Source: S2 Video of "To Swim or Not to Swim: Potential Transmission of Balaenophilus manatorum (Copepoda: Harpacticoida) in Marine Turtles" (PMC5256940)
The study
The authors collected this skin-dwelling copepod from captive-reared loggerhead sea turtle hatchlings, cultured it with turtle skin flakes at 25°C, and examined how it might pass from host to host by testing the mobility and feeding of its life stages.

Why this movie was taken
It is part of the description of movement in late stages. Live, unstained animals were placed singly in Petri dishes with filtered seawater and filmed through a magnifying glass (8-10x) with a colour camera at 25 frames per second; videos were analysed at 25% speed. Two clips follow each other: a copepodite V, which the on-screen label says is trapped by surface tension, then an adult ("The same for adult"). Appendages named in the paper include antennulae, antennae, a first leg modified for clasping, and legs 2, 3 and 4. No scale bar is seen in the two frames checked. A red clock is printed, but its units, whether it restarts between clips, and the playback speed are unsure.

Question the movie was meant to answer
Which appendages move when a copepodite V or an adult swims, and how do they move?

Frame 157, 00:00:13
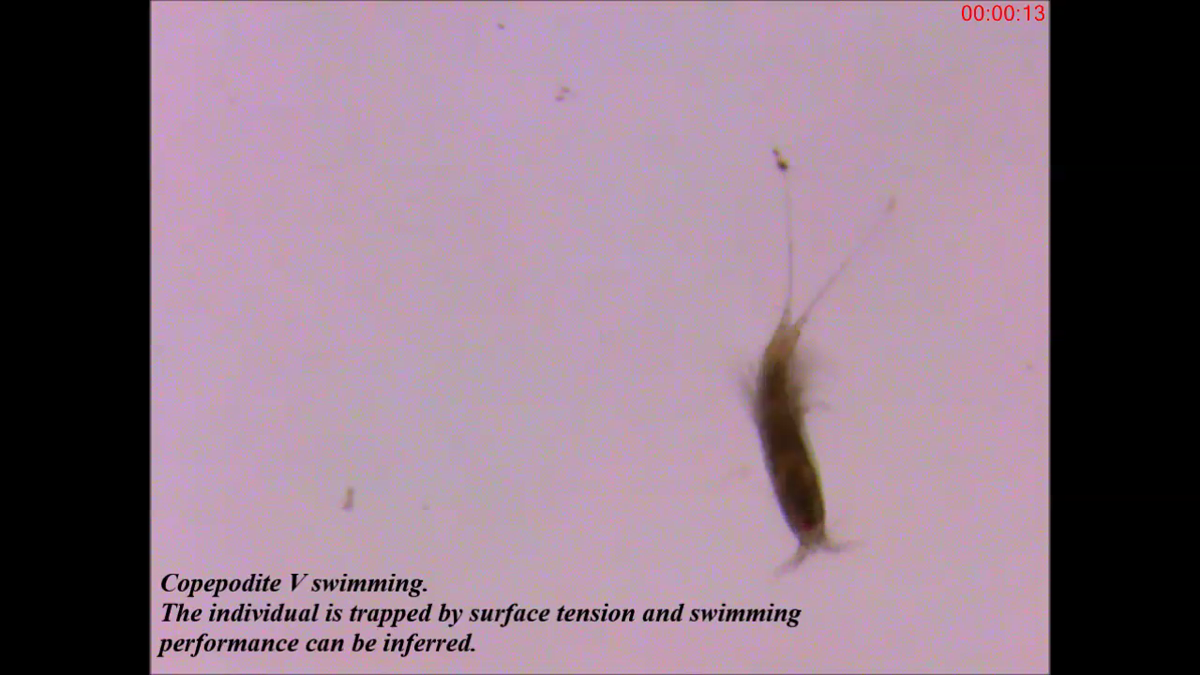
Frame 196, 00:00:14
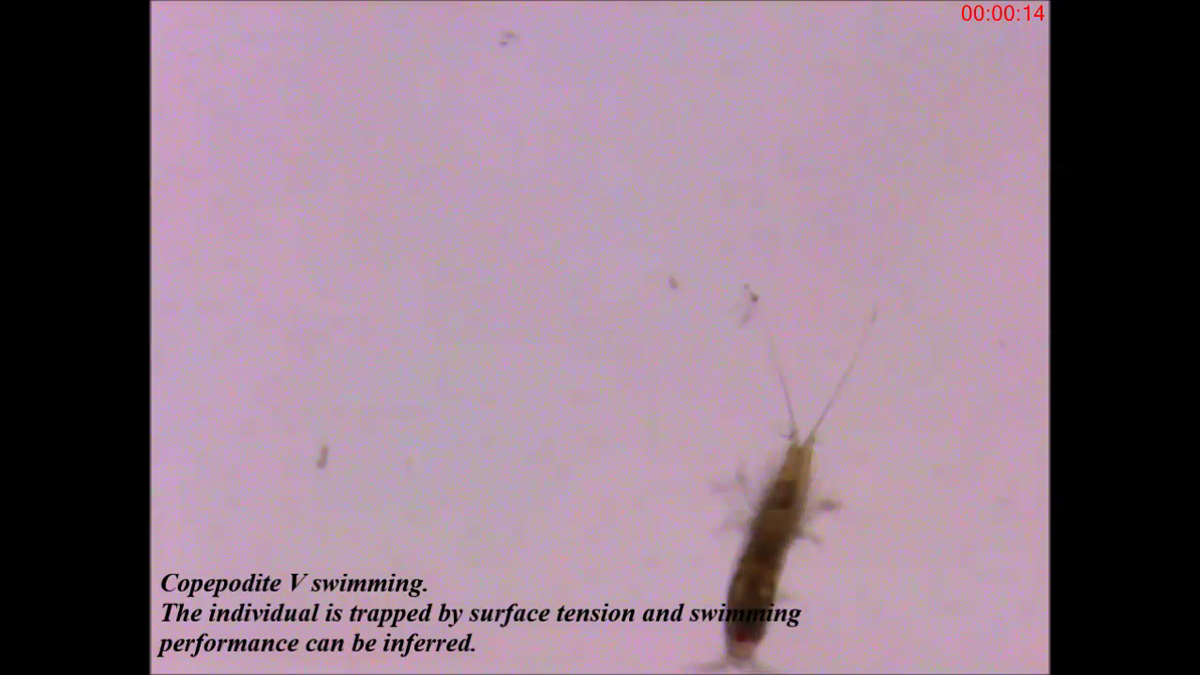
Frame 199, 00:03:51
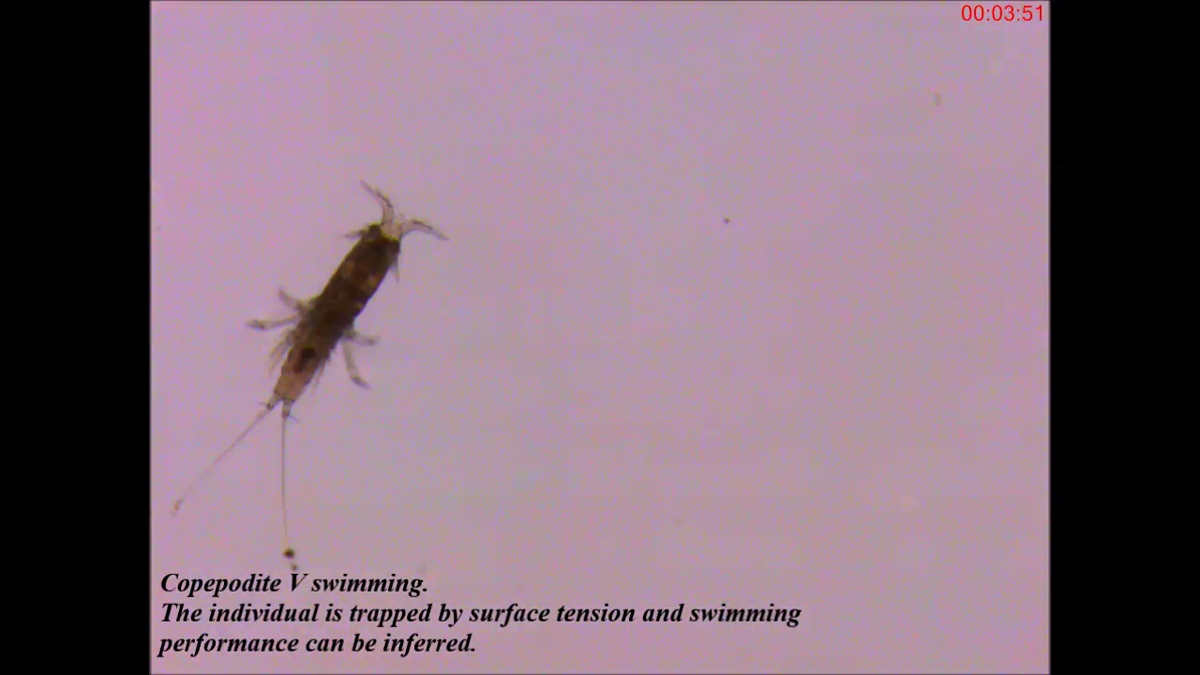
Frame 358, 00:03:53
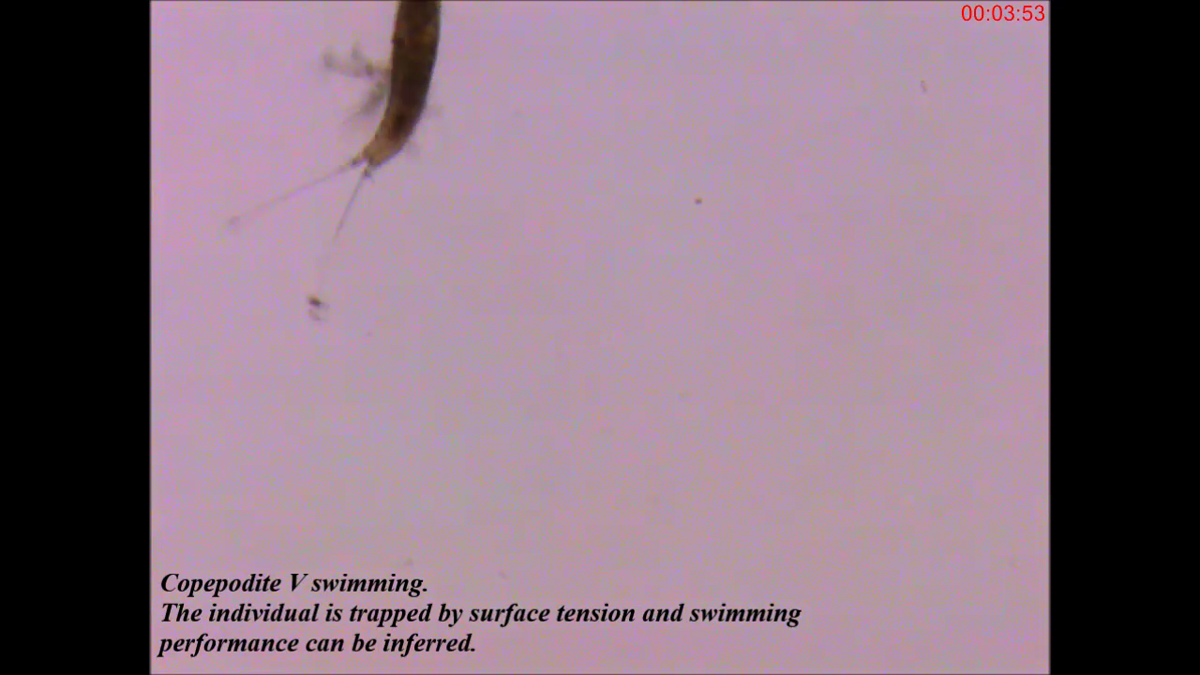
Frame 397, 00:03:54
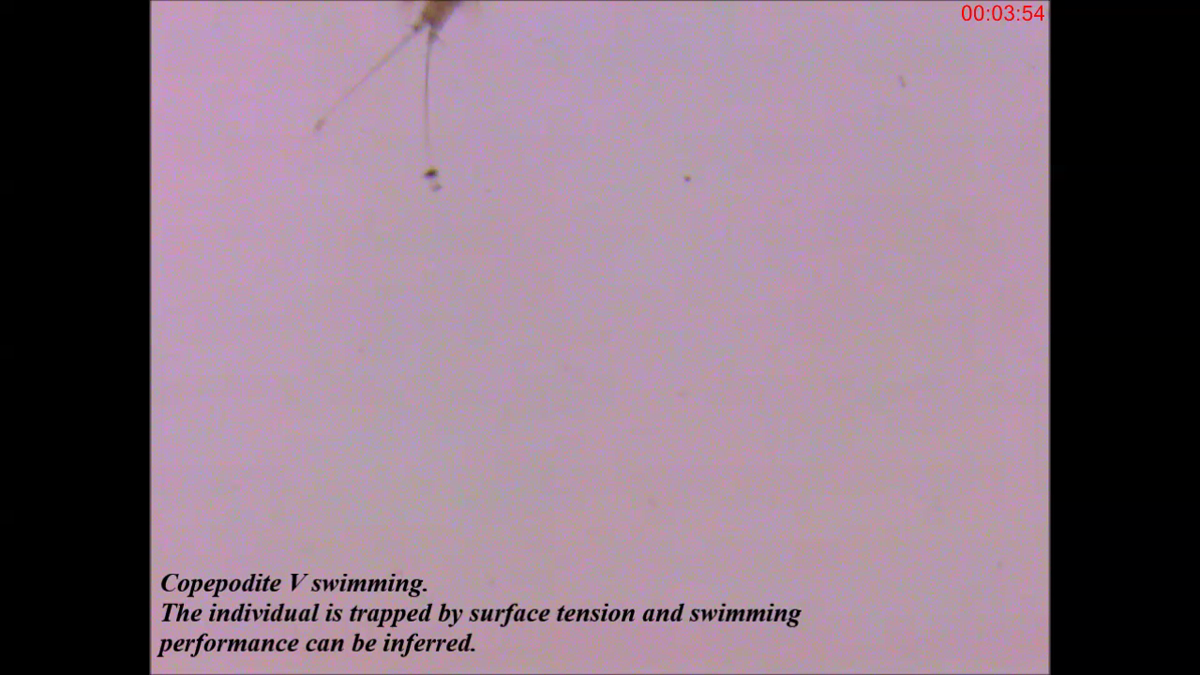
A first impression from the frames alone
Burst starts with antennules and rear fans swept away while the clasping leg is still out, like a back-to-front copepod jump sequence. Seen: in the pause (frames 199, 214) antennules, hooked limbs and fans are all displayed. By frame 250 the antennules are folded and the fans have left the flanks, while the two-branched limb still stands out, fairly sharp on one flank. By frame 286 the antennules are spread again and the limbs are blurred. Established: in many free-swimming copepods an escape jump folds the antennules, and the swimming legs then strike in sequence from the rearmost pair forward. Inference: this skin-dwelling harpacticoid may keep that order, with its clasping first leg striking last or only held out. The background describes leg 1 only as a clasper, so its place in the swimming sequence would be new. Antennule and fan onset fall between the sampled views, so their order is unknown.

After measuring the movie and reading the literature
Turtle copepod sometimes starts swimming with claspers out
In about half of the swimming starts examined in this film, the turtle-skin copepod's paddle legs disappear from its sides and its short antennae are folded while its clasping legs still stick out, but the film is too slow to tell in which order the legs beat.

The order of leg strokes, which the interpretation needs, could not be tested: no images fall within a stroke, there is no side view, and S3 does not resolve the limbs.

Balaenophilus manatorum clings to turtle skin with a hooked first leg, and its authors say it swims by backward strokes of antennules, antennae and legs 2-4. The first reader saw a burst beginning with antennules and fans gone while the clasper was still out, like the back-to-front order of a free-swimming copepod's jump.

The picture itself is real. Between 241 and 250 antennule area falls from 1246 to 170 px and the fan zone from 560 to 187 px, while the clasper zone goes from 1761 to 2172 px. It is a single camera image, held for several file frames. One clasper branch is smeared, so that leg already moves. By 259 the antennules are spread again.

It recurs, but not as a rule: 7 of 14 displayed-to-moving changes, scored by eye and not blind. In copepodite V it is 1 of 3; at 448 all limbs blur together and at 13 the antennules stay spread. In the adult's first segment it is 6 of 11; 646, 655, 691, 751 and 874 do not show it. Fan area falls in all five adult pairs measured with a stable body outline (0.45-0.70; quiet pairs 0.82-1.00), but clasper area holds better than the fans in only three of five, and one quiet pair shows a clasper ratio of 1.38, so that measure is noisy. Antennules newly fold in two of the five.

Images are 40 ms apart at the stated rate, or about 130 ms if the clock is real time, and some adult images are unseen. A calanoid beats its head limbs at about 52 Hz, so whole beats may be missed. Claspers visible in several sampled images while the body streaks fit a leg held out or dragged, but aliasing could give the same. The best case for a late clasper strike is 619-622-625, one event. A top view cannot tell fans swept back from fans tucked under or swung forward.

Leg 1 is inferred from Fig 6b. Rear-first limb waves are described in shrimp; for copepod jumps I rely on established knowledge. The label says the copepodite is caught at the surface, which may itself spread legs. What is left as new is small: the clasper is seen spread, and sometimes moving, during swimming in these two clips. High-speed film of submerged animals would decide.

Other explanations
1) Back-to-front sequence with leg 1 striking late (about 25%). For: 619->622->625, fans reduced with clasper out, then clasper displaced; this is one clear case. 241->250->259 is compatible. Against: 40-130 ms steps can join separate beats; 448 has all limbs blurred together; no following clasper strike is seen in most adult bursts, though images are missing.
2) No fixed order; each image is a chance phase of a cycle in which all legs move (about 30%). For: 7 of 14 changes lack the posture; clasper smear in 250 and 448. Against: fan area falls in all 5 measured adult pairs (0.45-0.70), below the quiet pairs (0.82-1.00).
3) Fans only hidden under the trunk, compatible with any of the above. Not excluded in top view; in 622, 733 and 805 short tips stick out sideways, so the legs could be mid-stroke or swung forward. Sweep direction is not shown.
4) Surface-film artefact, also compatible with the above. The label says the copepodite is trapped by surface tension, so limb posture may not be that of free swimming.
5) Video artefact: repeats and segment cuts exist, but 241, 250 and 259 are successive distinct images inside one segment. Unlikely.

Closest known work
Nearest opened: PMC5256940, same movie; reports backward strokes of antennules, antennae and legs 2-4. Left as new: only that the clasper is seen spread, and sometimes moving, in swimming images.
PMC12211559 (opened, passages): shrimp pleopods beat in a wave starting with the rearmost pair; names copepods among metachronal swimmers; different animal, timing resolved.
PMC10336373 (opened, passages): Centropages beats cephalic appendages at about 52 Hz; not leg order.
PMC7576154 (opened; searched words not found). PMC6837200 (abstract only): tail-to-head limb waves in krill-like swimmers.
PMC3480368 (abstract only): nauplius jumps. PMC13725759 (abstract only): Tigriopus hop-and-sink.
Antennule folding with rear-to-front leg strokes in copepod jumps is established knowledge from memory; no paper opened here states it.

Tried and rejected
Stepping 214-286 for order: rest and folded posture are consecutive camera images with nothing between. Axial appendage map of the adult clip: noisy, because motion blur shortens the body mask, so ratios were kept only for pairs with stable body length; 760->763 is given but not relied on. S3 as a test of submerged swimming: limbs not resolved. Reading 250 as a stage before 259 within one stroke: rejected, since several beats could fit between images. My first list of adult onsets held only cases that fit; the re-count adds the five that do not.

